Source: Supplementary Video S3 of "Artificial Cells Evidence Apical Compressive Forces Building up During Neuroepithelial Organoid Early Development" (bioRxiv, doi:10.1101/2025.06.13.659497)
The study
The authors make "artificial cells", which are fluorinated-oil microdroplets coated with a protein nanosheet displaying cadherins. They mix them with human induced pluripotent stem cells (iPSCs) to probe mechanical forces during early organoid development.

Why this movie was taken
It covers the embryoid body formation step, before neural induction. Single iPSCs (about 4,500 per well by the methods) were spun to the centre of an ultra-low-attachment well, and E-cadherin-functionalised droplets were added on top. The view is one greyscale transmitted-light panel with no fluorescent marker; cells and droplets are both seen by their outlines. The droplet size for this movie is not stated (the paper uses about 30 µm and 8 µm preparations). The printed clock runs from 2023-03-18 15:18 to 2023-03-20 12:31, about 45 h, or roughly 10 min per distinct frame. The scale bar appears to read 100 µm. A thin dashed square is an overlay.

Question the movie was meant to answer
How do the cells and the droplets arrange themselves over time, and where do the droplets end up relative to the cells?

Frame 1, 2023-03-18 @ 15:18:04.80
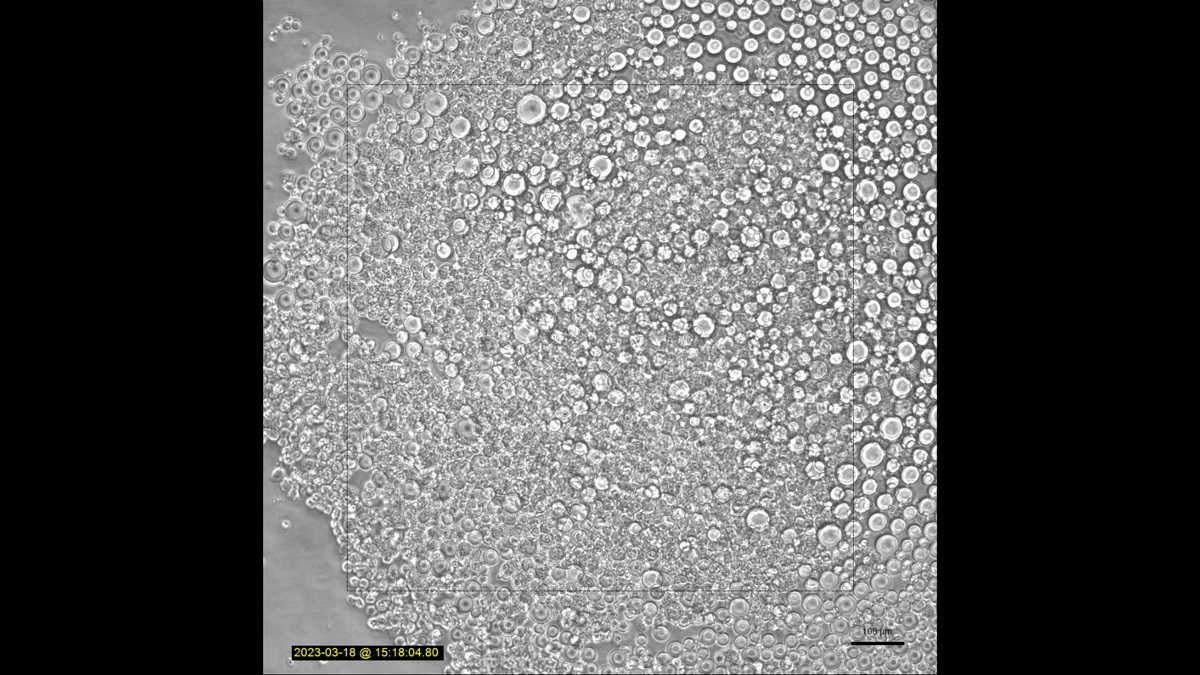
Human iPSCs are epithelial-like pluripotent cells that hold together through E-cadherin, whose extracellular domains bind between neighbours while catenins link them to contractile actomyosin. With no adhesive substrate in the ultra-low-attachment well, dissociated cells can normally only bind each other, so contacts spread, cortical tension pulls the group together and a compact embryoid body forms. Here they also meet passive partners: oil droplets whose protein nanosheet displays E-cadherin. A droplet can offer a cell a cadherin bond, but it has no actin cortex to pull back with. The experiment therefore asks whether adhesion alone incorporates droplets, or whether contractile cells sort them to the surface or exclude them.

At the start, the iPSCs are a loose, uncompacted sheet. Individual rounded cells remain distinguishable and the margin is ragged, with open gaps, so little collective tension has probably developed. The smooth spheres, mostly around 30 µm but quite variable, are the droplets. They are scattered through the cell layer and crowd almost cell-free along one flank, so mixing is uneven. Small bodies appear clustered on many droplets within the layer; these could be attached cells, or cells merely overlapping or refracted through the oil, so adhesion is not yet established.

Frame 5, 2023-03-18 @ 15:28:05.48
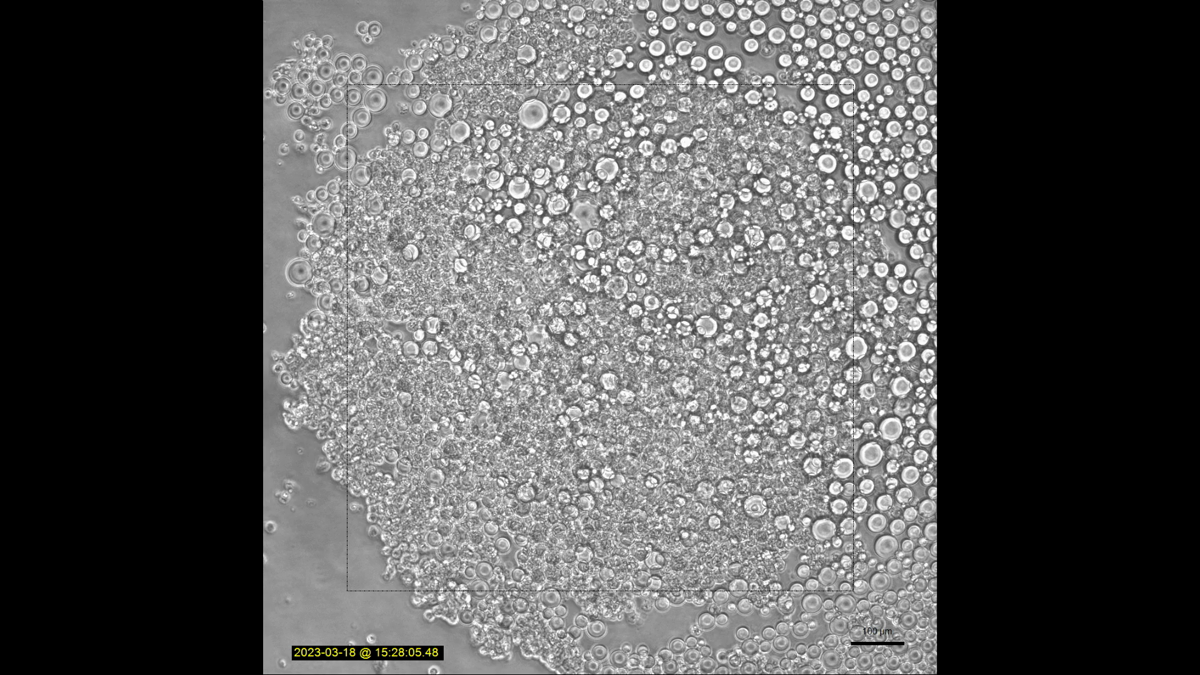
The iPSCs have begun to contract collectively. Over ten minutes the ragged left and lower-left margin retreats inward by roughly 40 to 100 µm, while structures near the centre barely move. Displacement that grows with distance from the centre suggests the whole sheet is shortening, probably as new E-cadherin contacts spread and link the cells' actomyosin cortices. An internal gap narrows as the cells draw together.

The droplets behave according to their contact with the cells. Those embedded in the left of the sheet move inward with it, and a large one on the outer margin is drawn in by about 45 µm with nothing visible pushing from outside, so it seems mechanically coupled to the cells. The largely cell-free droplets on the right stay almost still, and gaps open between sheet and droplets, especially below. This argues against drift of the whole field, though sliding down a curved well could contribute. Coupling now looks likelier, but cadherin bonding is not separated from simple trapping.

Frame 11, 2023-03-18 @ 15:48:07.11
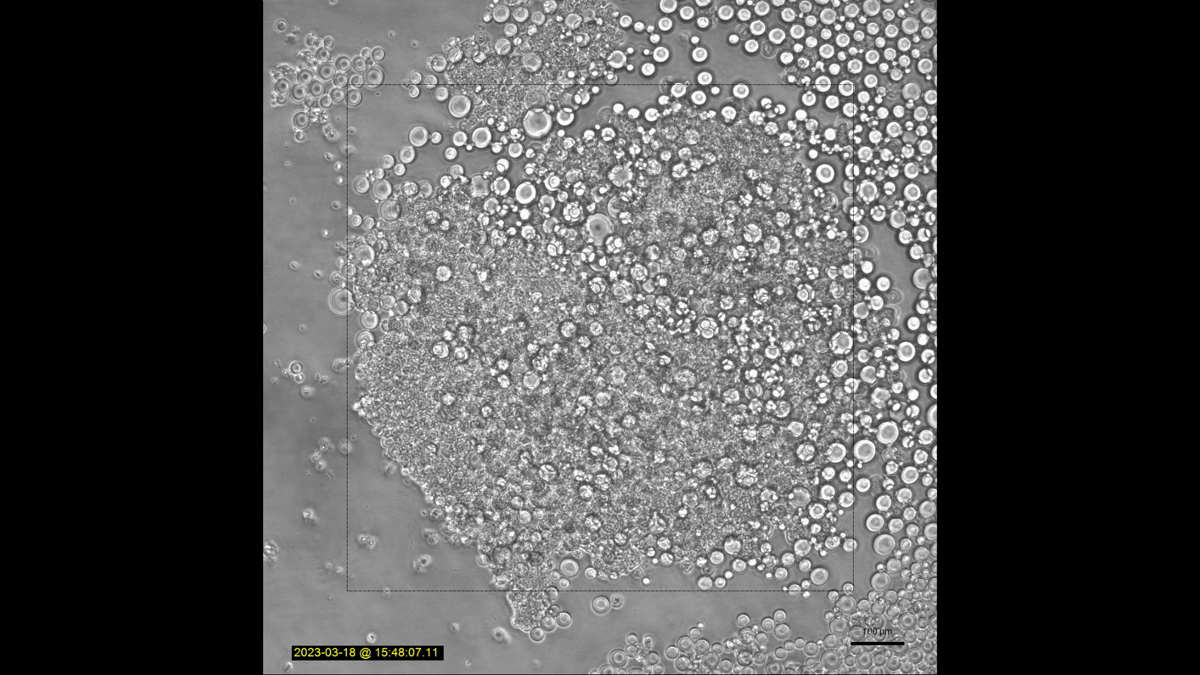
The iPSC sheet keeps shortening and is becoming a cohesive tissue. Its left and lower-left edges retreat by up to roughly 140 µm in 20 minutes, with no sign of slowing. Cell outlines blur together, the margin smooths and the internal gap closes, as expected if cadherin contacts are spreading and pooling cortical tension.

Contraction also tests the sheet's weak points. A cleft opens between the main mass and the upper lobe, which draws in its own edge; droplets line the opening and bridge part of it. The cells may be parting there because droplets, unable to contract, interrupt cell–cell contacts, though thin cell coverage alone would also do this.

Droplets in or against the tissue still travel with it, including the large marginal one, which moves in by about another 95 µm. The outlying cluster at the upper left and many droplets along the right and below are left behind as gaps widen. Uptake so far therefore follows contact with cells, without showing that E-cadherin bonds are responsible.

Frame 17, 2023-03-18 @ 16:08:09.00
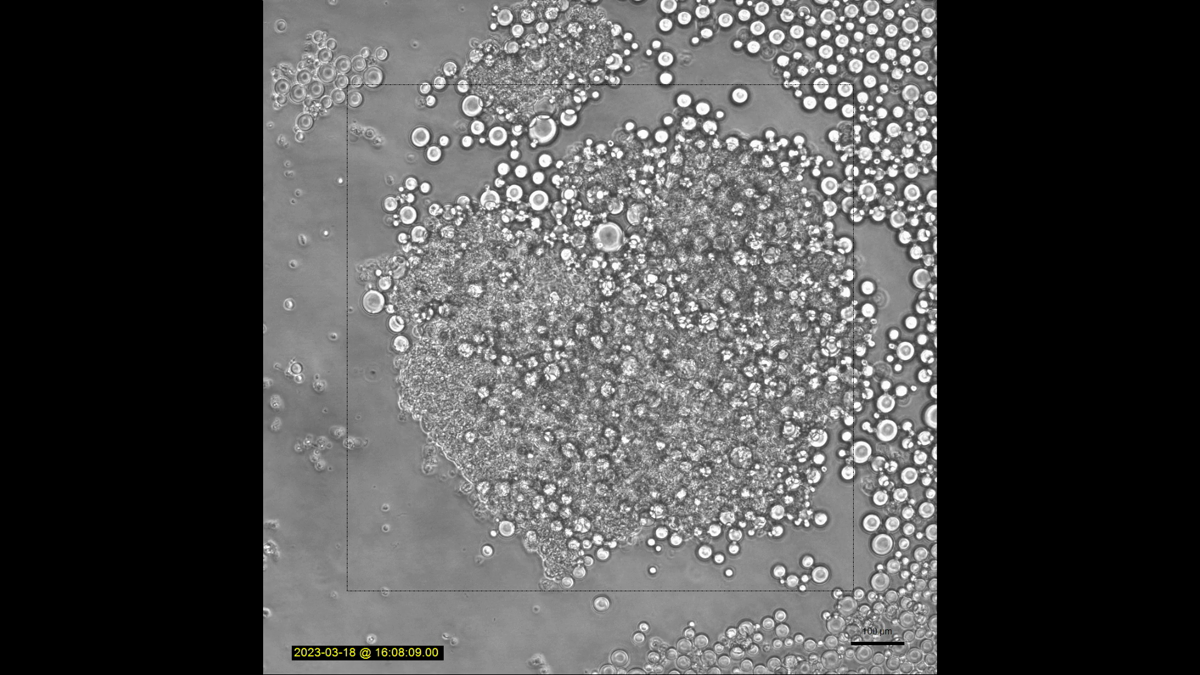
The iPSCs are now contracting from all sides and probably starting to pile up in three dimensions. The lower-right and lower margins pull in by roughly 60 µm and the left by about 80 µm, so the sheet converges on its own interior. Passive sliding down the well becomes less likely, since nearby loose droplets barely move. The tissue also darkens and its embedded droplets crowd together, as expected if cells and droplets are stacking as the footprint shrinks.

The lower tongue shortens by about 100 µm, and the upper lobe rounds into a nearly separate aggregate. Only a few droplets span the widening cleft, apparently without enough cell-cell contact to hold the two masses together.

At the upper-left margin, droplets that overlapped the cells now sit as a rim at or just outside the edge, yet still travel inward. Attached cells may be compacting past them, an early hint of surface placement. Many others remain inside, so there is no wholesale exclusion.

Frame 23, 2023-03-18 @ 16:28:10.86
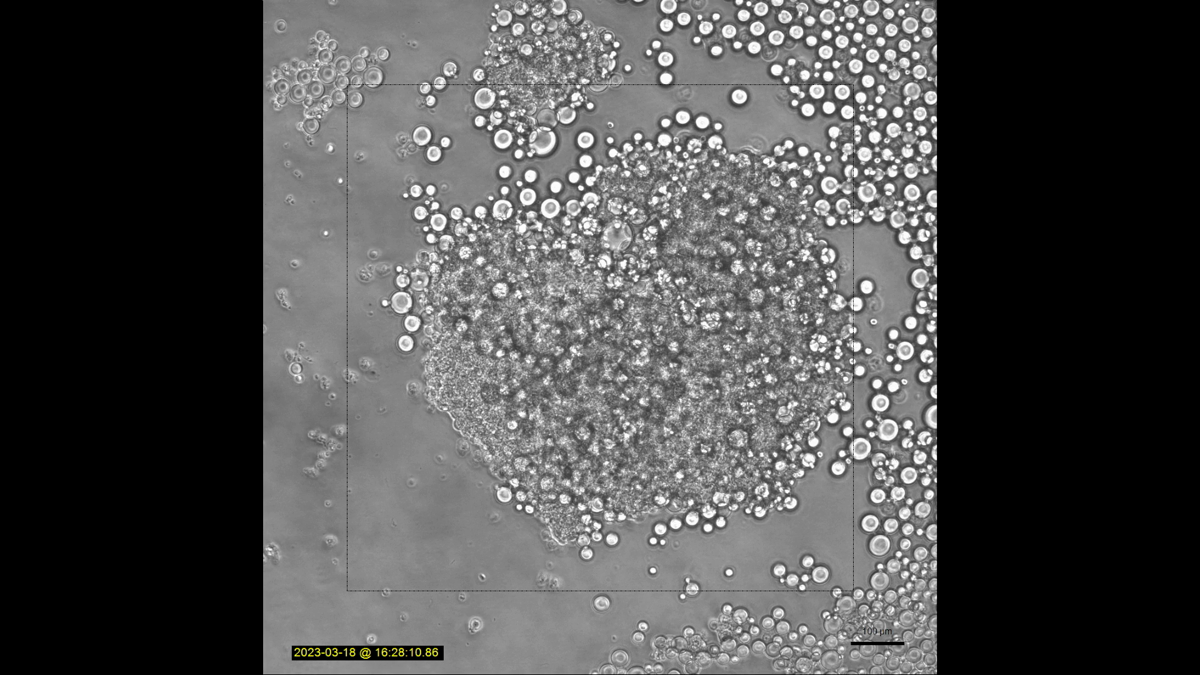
The iPSC mass is still contracting but more slowly, as expected when a sheet thickens and must deform its own packed contents. The left edge retreats by about 50 µm in 20 minutes, against roughly 80 µm in the previous interval. The lower tongue shortens by some 70 µm and its outline is becoming rounder, consistent with surface tension pulling in protrusions. The darker interior, with its blurred droplets, supports piling up.

Droplets at the left margin now reveal unequal coupling. The large one keeps pace with the tissue, but a smaller one that touched the edge moves only 10 µm or so, then stalls as cells withdraw from it. Contact alone therefore does not guarantee transport; firm attachment probably does, though the amount of cadherin bonding per droplet is unseen. The rim along the upper left still moves inward, while many droplets remain within the mass. The upper lobe stays separate and compacts on its own, with loose droplets left in the cleft.

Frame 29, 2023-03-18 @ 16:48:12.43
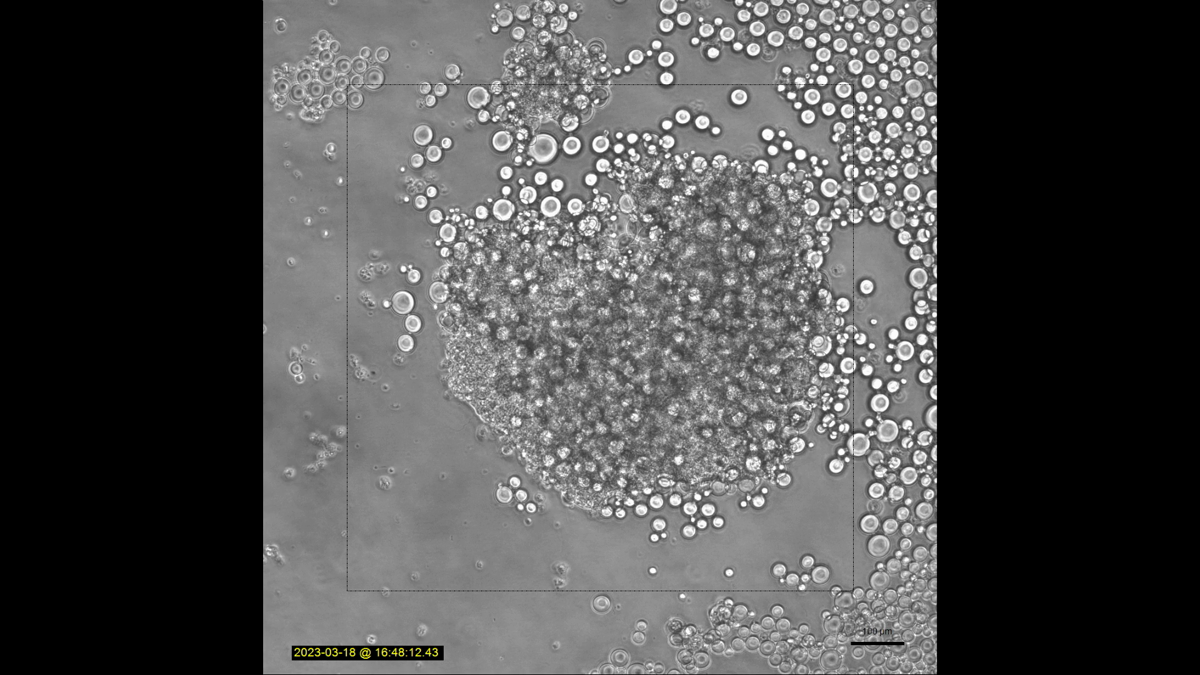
The iPSC mass is still contracting and is now rounding up, as a cohesive tissue does when surface tension pulls in its protrusions. The lower tongue, which retreats by about 65 µm, is nearly absorbed, leaving a smoother lower-left outline, while the left edge moves in by only about 40 µm. The upper right of the mass darkens as its top edge draws in, probably because cells and droplets there are stacking. The upper lobe also becomes smaller and denser, but remains separate.

The retreating margin now loses its best-coupled passenger. The large marginal droplet, drawn in by roughly 250 µm over the first 70 minutes, stops and stays put with its short chain of neighbours as a gap opens, while another large droplet set into the left edge still moves in by about 40 µm. Coupling that lasts an hour can therefore still fail, as expected if few bonds hold a droplet against a contracting edge. The cells also withdraw from a small group at the lower left that touched them 20 minutes ago, and from several along the bottom and top. Many droplets remain throughout the mass, so this is selective loss at the edge, not expulsion from the interior.

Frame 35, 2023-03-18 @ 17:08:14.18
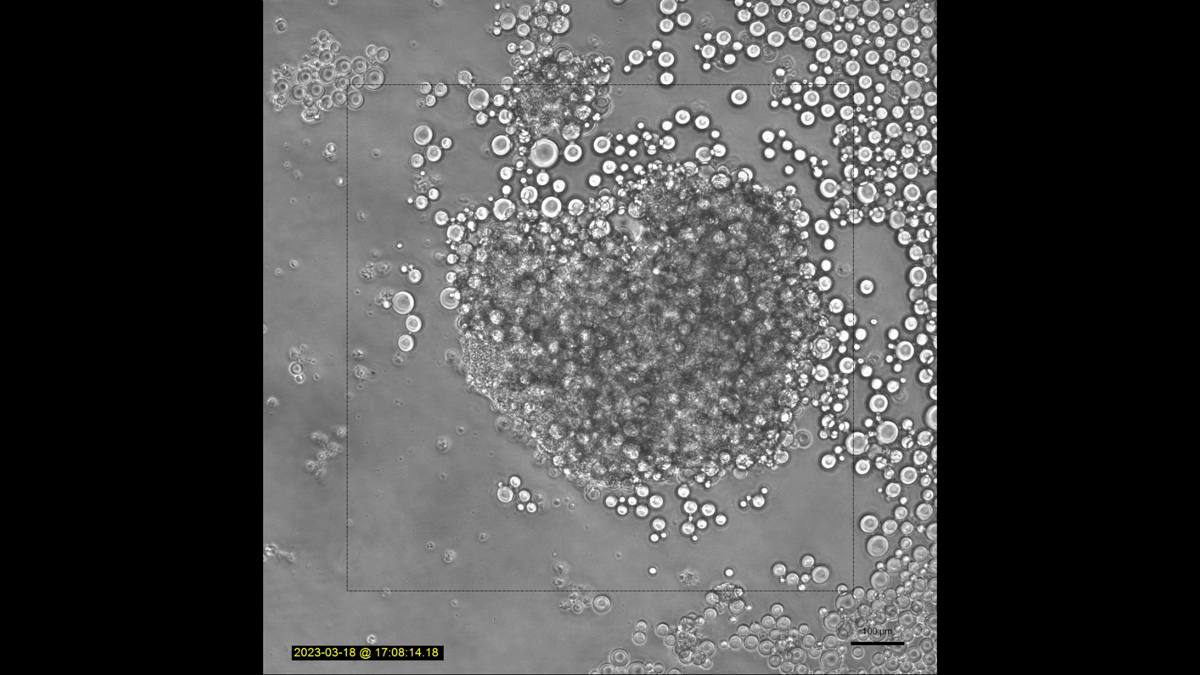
The iPSC mass continues to contract, at a pace similar to or slightly slower than before, and is settling into a rounder, thicker aggregate. The left and bottom edges draw in by about 30 to 40 µm, the right by roughly 20 µm, and the last of the lower tongue has merged into the outline. The interior darkens further and its droplets become harder to resolve, probably because more cells and droplets are stacked in the light path. A small cell-poor notch persists at the top, lined by droplets.

The boundary keeps sorting droplets by attachment. The second large droplet, set into the left edge after the first was left behind, moves in by only about 25 µm, less than the cells beside it, so it now protrudes; the tissue still pulls it but may be slipping past it. The chain holding the first one stays put as cells withdraw, and a column on the right is likewise left behind. Other droplets still bead the margin, while many remain inside. The upper lobe compacts separately, leaving droplets at its far end.

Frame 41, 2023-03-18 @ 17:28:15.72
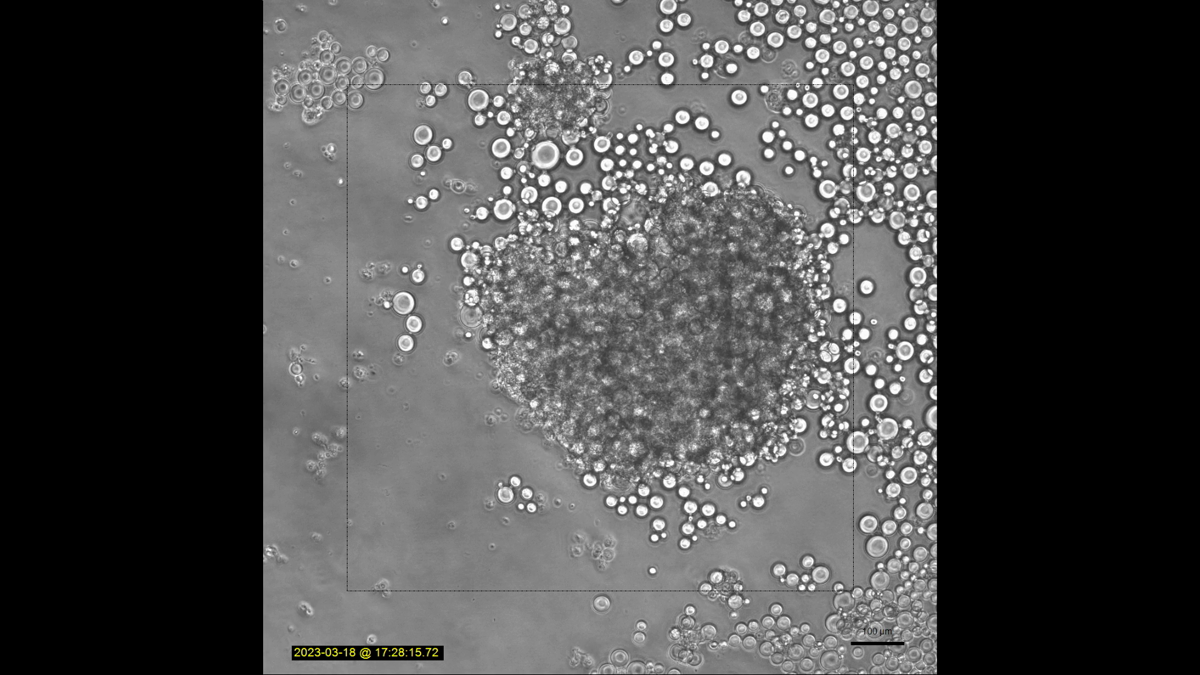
The iPSC aggregate keeps compacting, now unevenly. Its left and lower-left flanks draw in by about 50 µm and its top by some 35 µm, while the bottom and right shift little. Tension is therefore still rounding off the flattest, most extended side. A droplet-poor patch of cells there shrinks into the margin, and the interior darkens further, consistent with cells and droplets stacking more deeply.

The large left-edge droplet moves about as far as the tissue, downward along the margin as well as inward, so the slippage suggested earlier does not continue and it is probably still attached. It also loses focus while nearby loose droplets stay sharp. The thickening edge may be lifting it off the well floor, which would require a real grip on dense fluorinated oil.

Along the top, cells pull away from stationary droplets, while others remain as beads on the left and right margins. Rim placement is becoming clearer, but many droplets still lie within the aggregate's outline, and this projection cannot separate buried ones from those on its upper or lower surface.

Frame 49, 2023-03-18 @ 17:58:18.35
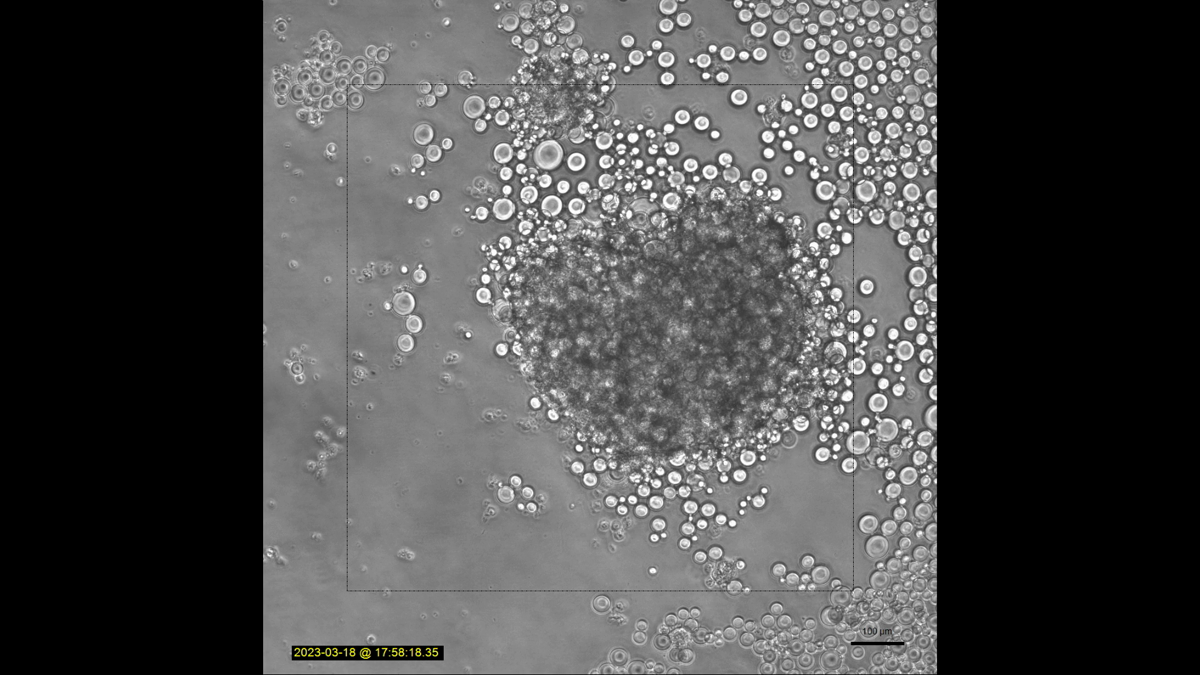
The iPSC aggregate is still compacting and is separating more clearly into a dense, cell-rich core and a droplet-rich fringe. Its left and lower-left flanks withdraw by roughly 40 to 50 µm and the bottom by about 30 µm, while the right moves little, so contraction remains strongest on the most extended side.

Several distinct droplets now border the previously droplet-poor lower-left flank, where tissue lay half an hour ago. Cells have probably contracted past droplets once beneath or within their edge, leaving them at the surface. That is how a cohesive tissue could move passive bodies outward without actively pushing them. The large left-edge droplet and its neighbours travel inward by about 50 µm, so the rim remains partly attached, whereas droplets below stay put.

Bright spots inside the core still suggest many droplets within its projected outline, though a slight focus change makes their fading hard to read. The upper lobe also shrinks, ringed by droplets and still separate.

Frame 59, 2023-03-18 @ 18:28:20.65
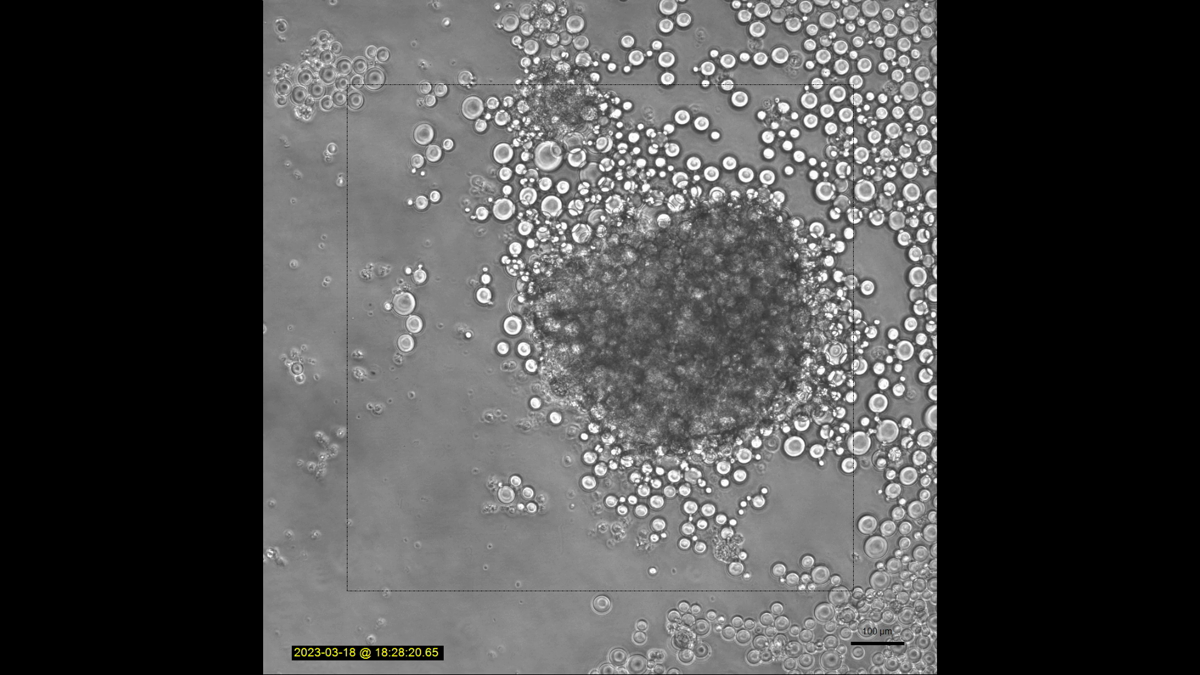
The iPSCs keep compacting and now shed droplets from a sharpening tissue boundary. Their left and upper-left flanks withdraw by roughly 40 to 50 µm and the bottom by about 20 µm, while the right barely moves. At the upper left, the retreating dense tissue uncovers droplets patterned with small bodies, consistent with attached cells or smaller droplets, though refraction could look similar. This supports cells contracting past droplets, which remain as a fringe.

The two droplets that bordered the lower-left flank half an hour ago have hardly moved and now stand clear of it, so that rim placement was partly temporary. At the lower right, a blurred droplet beside the edge becomes sharp as the tissue draws away. It has probably dropped to the well floor after losing its hold, since fluorinated oil is dense.

Inside, bright droplet-like spots are fainter, but deeper stacking could hide droplets as readily as their loss. The upper lobe compacts further and remains separate.

